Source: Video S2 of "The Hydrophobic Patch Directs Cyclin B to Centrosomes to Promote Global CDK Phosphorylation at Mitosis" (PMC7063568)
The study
The authors mutate the hydrophobic patch, a substrate-docking region of mitotic B-type cyclins, and test what it does for cyclin localization and the cell cycle, mainly in fission yeast and also in human cells.

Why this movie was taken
It belongs to the human-cell part, which compares wild-type cyclin B1 with a hydrophobic-patch mutant (HPM). This movie is the mutant; a companion movie shows wild type. Human U2OS cells stably express γ-tubulin-eGFP, which marks the centrosome, and are transiently transfected with cyclin B1(HPM)-mCherry. Live time-lapse at 37°C, followed through division. Top panel: γ-tubulin-eGFP; bottom panel: cyclin B1(HPM)-mCherry, same field, both in greyscale. Each frame is the most in-focus slice of a z stack, judged by the γ-tubulin signal. One image every 10 min, 17 frames; no clock printed. Scale bar 20 µm.

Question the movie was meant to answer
Where in the cell is the mutant cyclin B1 before and during division, and how does its position compare with that of the centrosome marker?

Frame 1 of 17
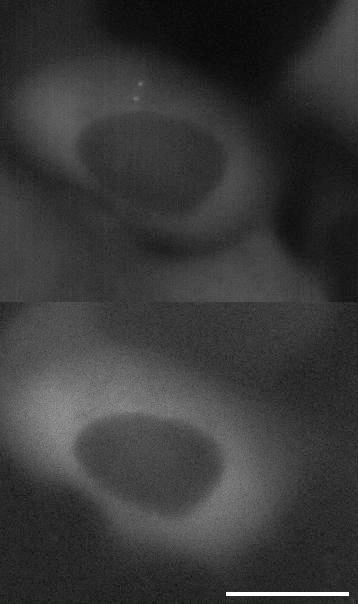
This U2OS cell is intact and in interphase, probably G2, and has not yet committed to mitosis. Cyclin B1 normally accumulates through S and G2 and binds Cdk1. The complex shuttles through the nucleus, but export by CRM1 keeps it mostly cytoplasmic, with a share on the centrosomes. At mitotic entry, active cyclin B1-Cdk1 appears on centrosomes and then rushes into the nucleus just before the envelope breaks down; at metaphase the APC/C starts destroying cyclin B1, which permits exit. The hydrophobic patch is a docking surface through which cyclins bind partners and substrates, so the mutant tests whether docking helps place cyclin B1, particularly at the centrosome.

Here cyclin B1(HPM)-mCherry fills the cytoplasm and is kept out of a smooth oval nucleus about 24 µm long, so the envelope is sealed and prophase import has not begun. γ-Tubulin-eGFP marks two foci about 2.5 µm apart beside the nucleus, most likely duplicated centrosomes that have not yet moved to opposite sides, over a soluble cytoplasmic pool. Cyclin B1(HPM) shows no matching spots there: mCherry at the foci is within about 3% of the cytoplasm around them. In the companion wild-type cell, cyclin B1 already forms clear spots on interphase centrosomes, typically 20–70% brighter than their surroundings, so this fits lost docking, although a much weaker pool could still hide in the bright cytoplasm. Neighbouring cells show little mCherry, as expected from transient transfection.

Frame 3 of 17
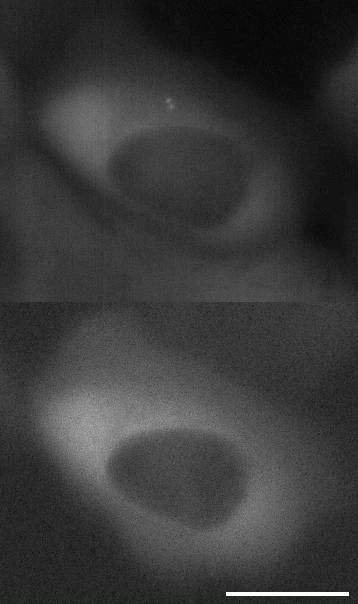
The cell is still before mitotic entry after 20 minutes: the nuclear envelope still holds cyclin B1(HPM) in the cytoplasm, so the prophase import has not begun.

The centrosomes have not started to separate. The γ-tubulin foci lie closer together, about 2.5 µm apart at first and just over 1 µm now, with most of the approach in the first 10 minutes. Paired centrosomes are probably still held by their linker and jostled by microtubule motors, though tilting of the pair in depth would also shorten the visible distance. In other cells, Nek2 dissolves the linker and Eg5 pushes the centrosomes apart around G2/prophase.

Cyclin B1(HPM) still forms no spots there. The cytoplasm at one end of the nucleus brightens in both mCherry and γ-tubulin-eGFP, which suggests that the cell is thickening locally, perhaps as its edge draws in, rather than that cyclin is gathering there. Whether this is early rounding is not yet clear.

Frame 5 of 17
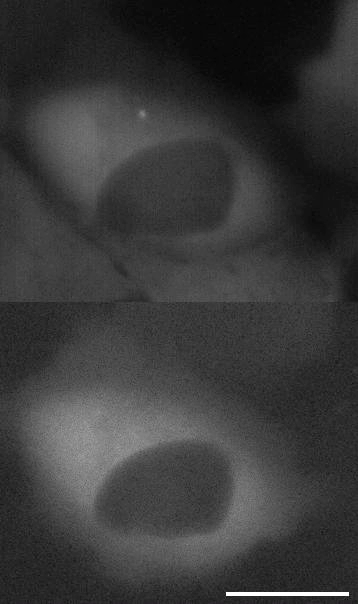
The cell remains in interphase after 40 minutes. The nuclear envelope still keeps cyclin B1(HPM) out, leaving a sharply bounded, mCherry-poor nucleus.

The centrosomes have drawn still closer: the two γ-tubulin foci are about 1 µm apart at first and still just resolvable 10 minutes later, then appear as a single spot. They are probably held together by their linker, although stacking in depth would look the same. Either way, the separation expected of prophase has not begun.

The nucleus changes its tilt and outline, but neither it nor the centrosome pair travels far within the cell. Both are displaced together with the neighbouring cells, so most of that shift belongs to the whole field. Measured against each other, the centrosomes move only about 2 µm and the gap from the pair to the nuclear edge opens slightly, from about 4 to 5 µm. The shared shift therefore says nothing about nucleus–centrosome tethering.

The bright cytoplasmic end spreads and dims slightly in mCherry instead of growing, which argues against early rounding. Cyclin B1(HPM) shows no spot at the γ-tubulin focus, although the companion wild-type cell carries cyclin on its centrosomes in interphase.

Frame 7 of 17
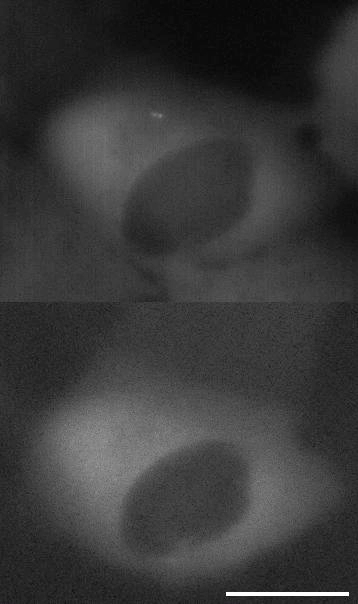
After an hour the cell is still in interphase: the nuclear envelope keeps cyclin B1(HPM) in the cytoplasm, and the nucleus remains sharply bounded and mCherry-poor.

The centrosomes are again two γ-tubulin foci, roughly 1 µm apart, within 10 minutes of appearing as one. This favours the earlier single spot having been an overlap, with the linked pair tumbling, although slight loosening is possible. It is not prophase separation, since the gap barely grows afterwards.

The nucleus turns by nearly 20°, mostly in the second 10 minutes. It and the centrosomes also shift a few micrometres, but the surrounding cells shift about 2 µm the same way, so little true travel is left and the cell cannot be said to be creeping. The gap between centrosomes and nuclear edge hardly changes, at about 5–6 µm, so this is mainly rotation in place, probably by microtubule motors or actomyosin. The nuclear envelope is indented on the side away from the centrosomes, which suggests mechanical deformation rather than breakdown.

Cyclin B1(HPM) still shows no spots matching the foci.

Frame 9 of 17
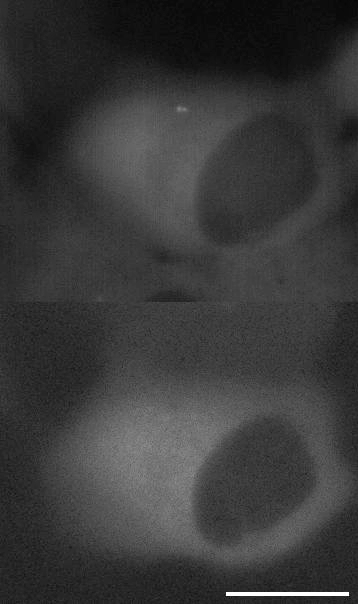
The cell is still in interphase at about 80 minutes. The nuclear envelope keeps excluding cyclin B1(HPM), and the γ-tubulin foci remain about 1 µm apart, so neither prophase import nor centrosome separation has started.

The main activity is nuclear repositioning. The nucleus moves about 11 µm toward one side of the cell, faster in the first 10 minutes, and turns, leaving only a narrow cytoplasmic rim ahead of it. The centrosome pair follows only about 4 µm, mostly later, so the nucleus moves about 7 µm relative to it and the gap from the pair to the nuclear edge widens from roughly 6 to 8 µm. Neighbouring features also shift a few micrometres the same way, so drift or collective movement may explain some motion, but not this change within the cell. Actomyosin or microtubule motors are probably moving the nucleus, with loose centrosome tethering.

The nuclear indentation deepens and then flattens while exclusion persists, supporting reversible deformation rather than envelope breakdown. Cyclin B1(HPM) still has no spot at the centrosomes, even with the nucleus farther away.

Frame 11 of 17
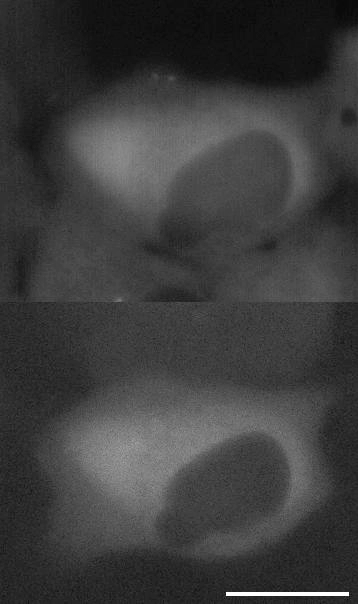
The cell has still not entered mitosis at about 100 minutes, but its centrosomes are beginning to move apart. The γ-tubulin foci stay about 1 µm apart for the first 10 minutes, then reach roughly 2.5 µm. This may be linker loosening or early Eg5-driven separation, but the gap only matches that in the first frame, so it is not yet proof of prophase.

The centrosome pair moves about 6 µm, steadily, toward the nearby cell edge, while the nucleus swings back about 5 µm and elongates. Their gap widens to around 14 µm, weakening the case for tight tethering. One end of the nucleus narrows into a lobe, probably squeezed, since cyclin B1(HPM) remains excluded.

The cytoplasm brightens again in both channels as part of the cell margin draws in, consistent with thickening and perhaps early rounding, although a different focal slice could contribute. Cyclin B1(HPM) still shows no centrosomal spots, even though the foci now lie in dimmer peripheral cytoplasm, where a strong pool would be easier to see.

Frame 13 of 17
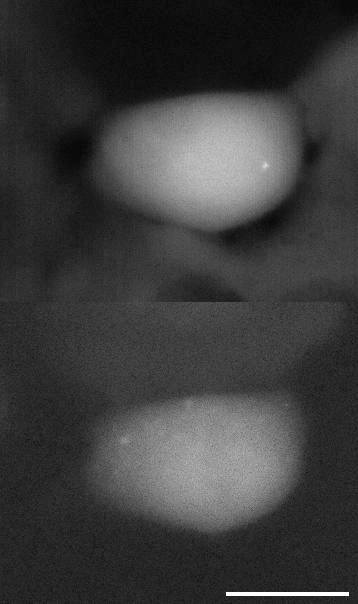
The cell has now entered mitosis, passing from interphase through prophase to envelope breakdown in 20 minutes. In the first 10, the centrosomes leave the cell edge, brighten and separate to about 12 µm, one lying over the nucleus and one about 2 µm from its notched edge. This fits γ-tubulin recruitment during maturation, Eg5-driven separation and probably dynein pulling on the envelope, so the earlier 2.5 µm gap was probably the start. The nucleus stays outlined but is much less mCherry-poor. Soluble γ-tubulin-eGFP loses its exclusion at the same moment, so thickening cytoplasm above and below, or an envelope starting to leak, could explain this as well as cyclin import. In the companion wild-type prophase, cyclin B1 becomes brighter in the nucleus than around it while γ-tubulin only evens out; here cyclin still lags.

A diffuse mCherry patch 3–4 µm wide surrounds the centrosome over the nucleus. It stays dimmer than the open cytoplasm and has no sharp centre, so a cytoplasm-filled dent is likely, but weak recruitment remains possible. The other centrosome has no mCherry spot, whereas wild-type cyclin forms compact spots on both.

By 120 minutes, the cell has rounded and cyclin B1(HPM) fills it with no nuclear boundary. The one centrosome in focus lacks an mCherry spot, while the few mCherry puncta elsewhere lack γ-tubulin and are probably aggregates or vesicles. Cyclin remains abundant, so its destruction is not yet evident.

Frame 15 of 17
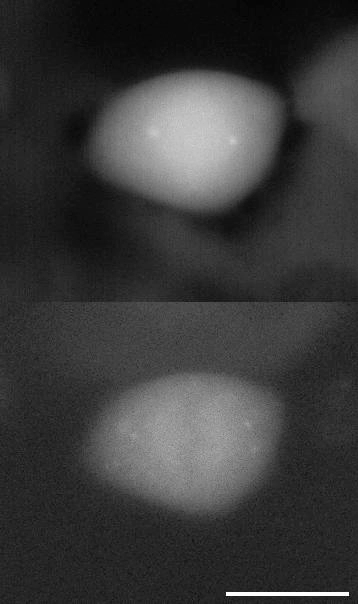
The cell has built a bipolar spindle and probably reached metaphase. By 130 minutes both centrosomes are in view about 13 µm apart, and they keep that spacing for the next 10 minutes, as expected when Eg5 and kinetochore-microtubule forces balance and anaphase has not begun. Midway between them, a faint band across the spindle axis is poorer in mCherry; it is probably the aligned chromosomes displacing cyclin B1(HPM).

Cyclin B1(HPM) stays diffuse, only about 5% richer on either side of this band, so weak spindle association remains possible. It makes no spots at the γ-tubulin poles; the mCherry puncta lie roughly 3–5 µm away. In the companion wild-type cell, cyclin B1 lights up the spindle and its poles just after envelope breakdown, and in other cells tagged wild-type cyclin B1 sits on metaphase centrosomes and spindle, with centrosome binding depending on the MRAIL motif (PMC3594322). The even spread here therefore fits a docking defect, though bright cytoplasm could hide a small pool.

mCherry dims slightly while γ-tubulin-eGFP does not. This may be early APC/C-driven destruction, but bleaching could do the same; most cyclin clearly remains.

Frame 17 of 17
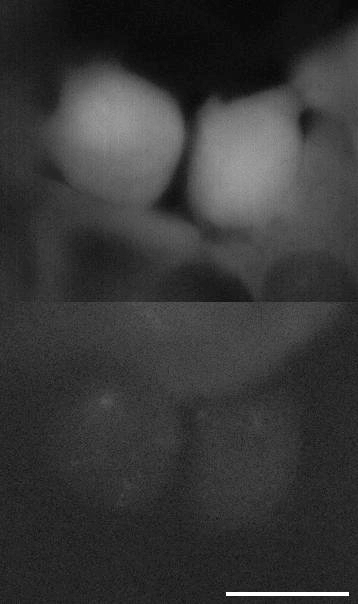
The cell leaves mitosis in 20 minutes: it passes anaphase and cleaves in two, and most cyclin B1(HPM) disappears. By 150 minutes the γ-tubulin poles have moved from about 13 to 19 µm apart, and the single cyclin-poor band has become two, about 10–11 µm apart, probably the separated chromatid sets. The spindle is therefore elongating in anaphase B, although the cell is still undivided. In the next 10 minutes a furrow separates two rounded daughters; abscission cannot be judged.

Cyclin B1(HPM) falls by only about a quarter in the first 10 minutes, then to roughly a sixth of its level at 140 minutes. Much of the loss thus follows chromosome separation; human cells do keep degrading cyclin B1 through anaphase (PMC6706241). γ-Tubulin-eGFP remains strong in both daughters and the mCherry haze outside the cell persists, which argues against bleaching as the main cause and supports APC/C-driven destruction. The mutant therefore appears degradable, as expected if its destruction box works without the patch. The surviving puncta are probably aggregates or lysosomes; the dividing wild-type cell has similar puncta without γ-tubulin.

Cyclin B1(HPM) makes no spots at the anaphase poles. In the daughters no γ-tubulin foci are resolved, perhaps through defocus or γ-tubulin loss at exit, so colocalization cannot be tested. Overall, this cell divides without detectable centrosomal mutant cyclin. The companion wild-type cell has clear centrosomal cyclin in interphase and prophase, so the absence looks like a defect of the mutant, judged from one cell of each.

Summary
Cyclin B1 activates Cdk1. Where the complex sits and when the APC/C destroys cyclin help order mitosis. For about 100 minutes, this cell's sealed nuclear envelope kept cyclin B1(HPM) mostly cytoplasmic while the nucleus turned, deformed and, after about an hour, moved away from the centrosomes. The γ-tubulin-marked centrosomes stayed paired, mostly about 1 µm apart, and ended far from the nucleus. They began separating at 100 minutes and were about 12 µm apart, beside or over the nucleus, at 110, when the nucleus also looked less mCherry-poor, through early import, a leaking envelope or thickening. By 120 minutes the cell had rounded and cyclin filled it without a nuclear boundary, so the envelope had broken down. The poles held about 13 µm apart at 130–140 minutes, with a faint cyclin-poor band between them, probably aligned chromosomes. At 150 minutes the poles were 19 µm apart and the band had split in two, as in anaphase, with about three-quarters of the cyclin left. By 160 minutes a furrow had separated two daughters and most cyclin was gone while γ-tubulin-eGFP persisted, consistent with APC/C-driven destruction.

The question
Before division, cyclin B1(HPM) is mainly cytoplasmic and excluded from the nucleus (frames 1–11). It may begin entering the nucleus in frame 12, then spreads through the mitotic cell (frames 13–15) and largely disappears by frame 17. It forms no detectable spots matching γ-tubulin at interphase centrosomes or spindle poles: mCherry there stays within about 4% of its surroundings. Its few mitotic puncta lie elsewhere. The diffuse mCherry around one centrosome in frame 12 is ambiguous. In the companion wild-type movie, cyclin B1 forms clear spots on interphase and prophase centrosomes, typically 20–70% above their surroundings, and lights up the spindle and poles just after envelope breakdown. The strongest test is therefore in interphase and prophase, not only at the spindle poles of frames 14–16. The pair of movies supports the patch being needed for centrosomal cyclin B1, but a weak pool could still be hidden, expression may differ, and this is one cell of each.

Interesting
1. The centrosomes came to lie about 14 µm from the nucleus, then were back at it within 10 minutes at prophase. Wild-type centrosomes also reach the cell edge before prophase, so this is probably not due to the mutation. In U2OS cells BICD2 recruits dynein to nuclear pores in G2 and keeps centrosomes near the nucleus, and when dynein is suppressed kinesin-1 pushes them apart about an hour before envelope breakdown (PMC2850381). A late shift from kinesin-1 to dynein would fit the timing here, but is a guess; depleting BICD2 or kinesin-1 would test it.

2. Much of the mutant cyclin was still present in anaphase: about three-quarters of its 140-minute level at 150 minutes, when the chromatid sets had apparently separated. In the wild-type movie only about a fifth of the peak was left when the cell had elongated. Degradation may be slower or later for the mutant, or expression level and 10-minute sampling may explain it. Confidence is low; imaging many cells every minute with labelled chromosomes would decide.

3. The cell went from envelope breakdown (110–120 minutes) to anaphase (140–150) in roughly 20–40 minutes, without visible mutant cyclin at the poles. Centrosomal cyclin may be dispensable for this timing, but untagged endogenous cyclin B1 is presumably present and may occupy the centrosomes. Confidence is low from one cell; replacing endogenous cyclin B1 with the mutant and timing many divisions would test it.

